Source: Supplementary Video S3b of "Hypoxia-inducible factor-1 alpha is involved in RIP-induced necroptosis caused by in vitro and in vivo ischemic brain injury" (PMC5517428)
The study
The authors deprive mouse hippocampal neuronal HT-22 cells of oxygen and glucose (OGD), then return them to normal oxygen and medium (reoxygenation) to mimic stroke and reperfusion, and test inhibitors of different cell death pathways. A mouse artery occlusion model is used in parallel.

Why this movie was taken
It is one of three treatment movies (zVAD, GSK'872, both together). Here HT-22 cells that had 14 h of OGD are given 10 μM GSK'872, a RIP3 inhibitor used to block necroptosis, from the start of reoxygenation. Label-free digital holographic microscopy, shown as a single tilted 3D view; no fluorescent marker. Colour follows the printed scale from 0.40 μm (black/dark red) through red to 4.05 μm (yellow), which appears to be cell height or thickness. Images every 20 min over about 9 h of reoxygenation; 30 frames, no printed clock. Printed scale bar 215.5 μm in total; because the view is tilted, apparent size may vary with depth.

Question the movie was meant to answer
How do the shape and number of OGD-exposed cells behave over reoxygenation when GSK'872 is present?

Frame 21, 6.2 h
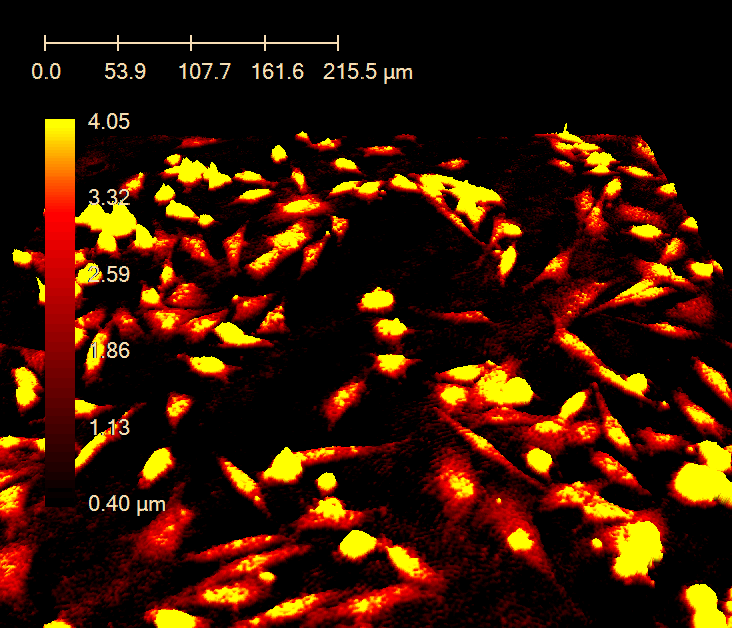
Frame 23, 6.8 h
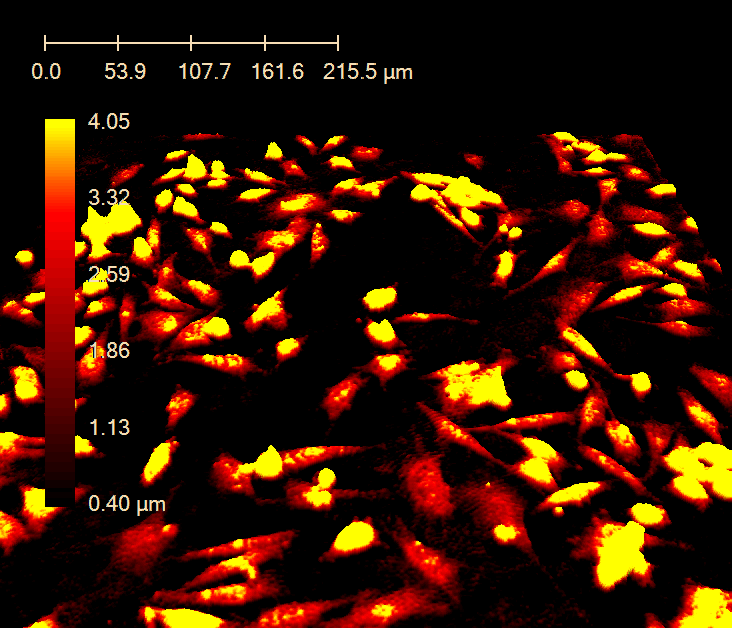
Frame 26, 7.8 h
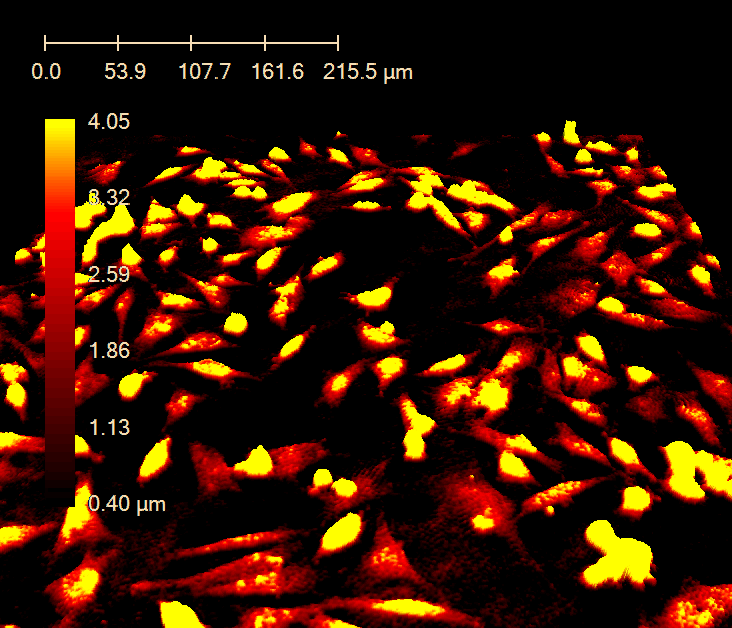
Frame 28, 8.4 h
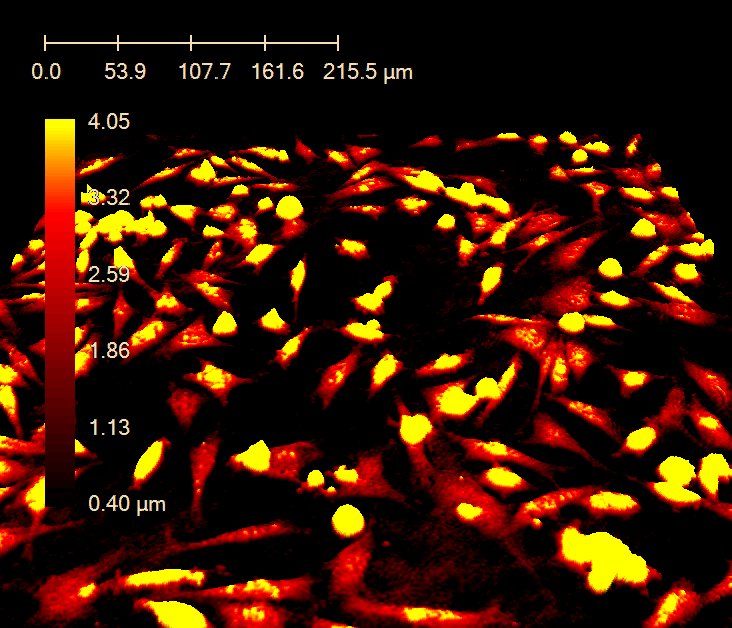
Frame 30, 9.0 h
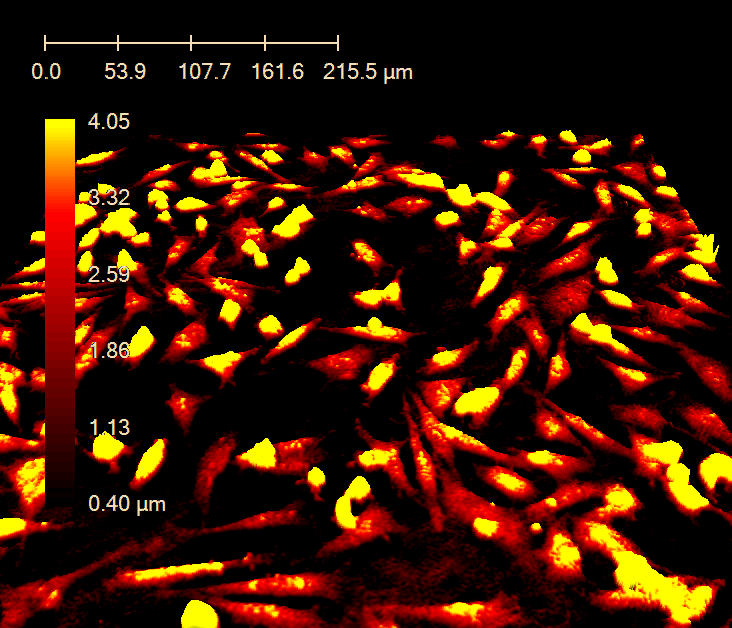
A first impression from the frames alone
A cell seems to round up, partly relax, then round again and cleave about two hours later. Frames: the cell is thick, smooth and round at 6.2 h, broadens to an ovoid by 6.8 h, is tapered at both ends at 7.8 to 8.1 h, rounds fully at 8.4 h and splits into two similar bodies at 8.7 h. It stays in nearly the same place, so its identity is fairly secure. Known: mitotic rounding normally leads straight to cleavage, but stressed cells in early prophase can reverse mitotic entry (antephase response, p38-linked). Inference: this could be a delayed or reversed mitotic entry after OGD and reoxygenation. A plain contraction followed later by an ordinary mitosis is the main alternative. The notes report the steps but not the double rounding.

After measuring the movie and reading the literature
Cell bunches up, lengthens, then rounds and divides
One mouse nerve-type cell recovering from oxygen and sugar loss bunched up without becoming round, lengthened over two hours, then rounded once and split; a cell in the normal-growth movie went through much the same shapes, so there is no good sign that the stressed cell tried to divide twice.

No test of chromatin or cell-cycle state is possible in these label-free images, so cause is untested. What can be tested is shape, in one cell.

That cell is real and mostly as described, but it does not round twice. It can be followed from frame 21 (6.2 h) to frame 28 (8.4 h); at frame 29 two bodies of 445 and 416 px take its place. Its aspect ratio is 1.41, 1.39, 1.63, 1.60, 1.98, 1.95, 2.11, then 1.08, stable over three thresholds. The early compact stage is polygonal with attached processes. Only frame 28 is a sphere. In frame 20 the cell most likely to be the same one is elongated and about 36 px away after drift correction, so it probably contracted while moving. It then lengthened without thinning: 82-86% of its pixels stay at the colour ceiling. Height and volume are unreadable because the colour is clipped and the view tilted.

The first reader said the idea would fail if control cells showed the same shapes. One does. In the normal-growth movie S2a a cell goes from compact (1.28) to a thick spindle (1.6-2.9) for ten frames, to a sphere (1.19), then a two-lobed body; its division is probable rather than certain. A cell in S3c is similar, though it first appears round while leaving a clump. Another S3c cell contracts nearly to a sphere and lengthens again without dividing while watched.

Evidence against calling this typical: of eight readable or probable divisions scored by eye, unblinded, only three have a long thick phase; five spheres show none at their position just before. Frequencies cannot be compared between treatments, because candidates were picked by roundness and the automatic finder missed divisions.

The best reading is an interphase contraction and elongation, then one ordinary mitosis (about 85%, inference, this cell only). Late-G2 adhesion loss, known to begin hours before mitosis, may explain the thick phase. Reversed mitotic entry is about 4%: antephase is defined by molecular markers, none visible here. The movie stops one frame after the split, so fragmentation is not fully excluded.

The paper's text and Figs 1, 2, 4 and 5 do not describe single-cell division shapes; images of Supplementary Figs S1-S3 were unavailable. Mitotic rounding is well known. What remains is one ordinary example; a chromatin marker imaged every 2-5 min would settle it.

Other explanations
1. Reversed or aborted mitotic entry (antephase-type) after OGD: about 4%. For: stressed culture; division about 2 h later; most scored divisions lack the long thick phase. Against: no sphere at first stage; similar sequence without OGD in S2a; compact cells that do not divide. Untested: chromatin, CDK1, p38. 
2. Late-G2 loss of adhesion as cause of the long thick phase: about 25%, overlapping with the best explanation. For: thickness sustained for 2 h; published G2 disassembly hours before mitosis. Against: 5 of 8 scored divisions lack the phase. 
3. Two different cells: about 5% for frames 21-28 (small steps, no other thick cell adjacent), about 15% for the frame 20-21 link. 
4. Display or phase artefact: about 3%. Stable at three thresholds; failed hologram is before the sequence. 
5. Fragmentation or death rather than division: about 7%. For: the bodies form a joined C at frame 30, and daughters are not seen to spread. Against: two bodies of similar size right after a sphere, like the S3c pair.

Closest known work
Nearest: PMC6122981 (opened, passages). Adhesion complexes shrink in G2 and disassemble several hours before mitosis, ahead of rapid rounding. Same: cells prepare their shape well before rounding. Differs: HeLa, adhesion markers, no stress. Left as new: only one HT-22 example seen by holography, of no established cause. 
PMC7423972 (opened, passages): adherent cells round in early prophase, nearly universal. Same: final sphere. Differs: no earlier contraction. 
PMC5007458 (opened, passages): antephase defined by separated centrosomes, H3 Ser10 and CDK1 phosphorylation; cites reversible arrest under stress, shows irreversible exit after DNA damage. Differs: molecular readouts, not outlines. 
PMC4160194 (opened, passages): holography of L929; G2/M arrest raises phase volume; warns phase volume does not separate refractive index from thickness. Differs: population averages. 
PMC11962124 (not opened, abstract only): PLK1 inhibition holds cells in a prophase-like state for hours.

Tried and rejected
Automatic tracking for a contraction base rate: only 14 blob tracks of 6 or more frames in 6 movies, too few. Automatic division finder: hits index, S3c, 2 in S2a (one clear), 1 ambiguous in S1a, none in S3a or S2b; by eye it missed divisions, including S3a frames 15-17 and a likely one in the main movie near (420,430), so its zeros are not absence. By-eye scoring of sphere candidates: most were crowded, moved away or did not visibly divide; a few candidates (repeats of the same cells or crowded S1a cells) were not displayed in either sheet. S3a (188,542) rejected as a comparison because it merges with neighbours. Volume estimate rejected (clipped colour, perspective).

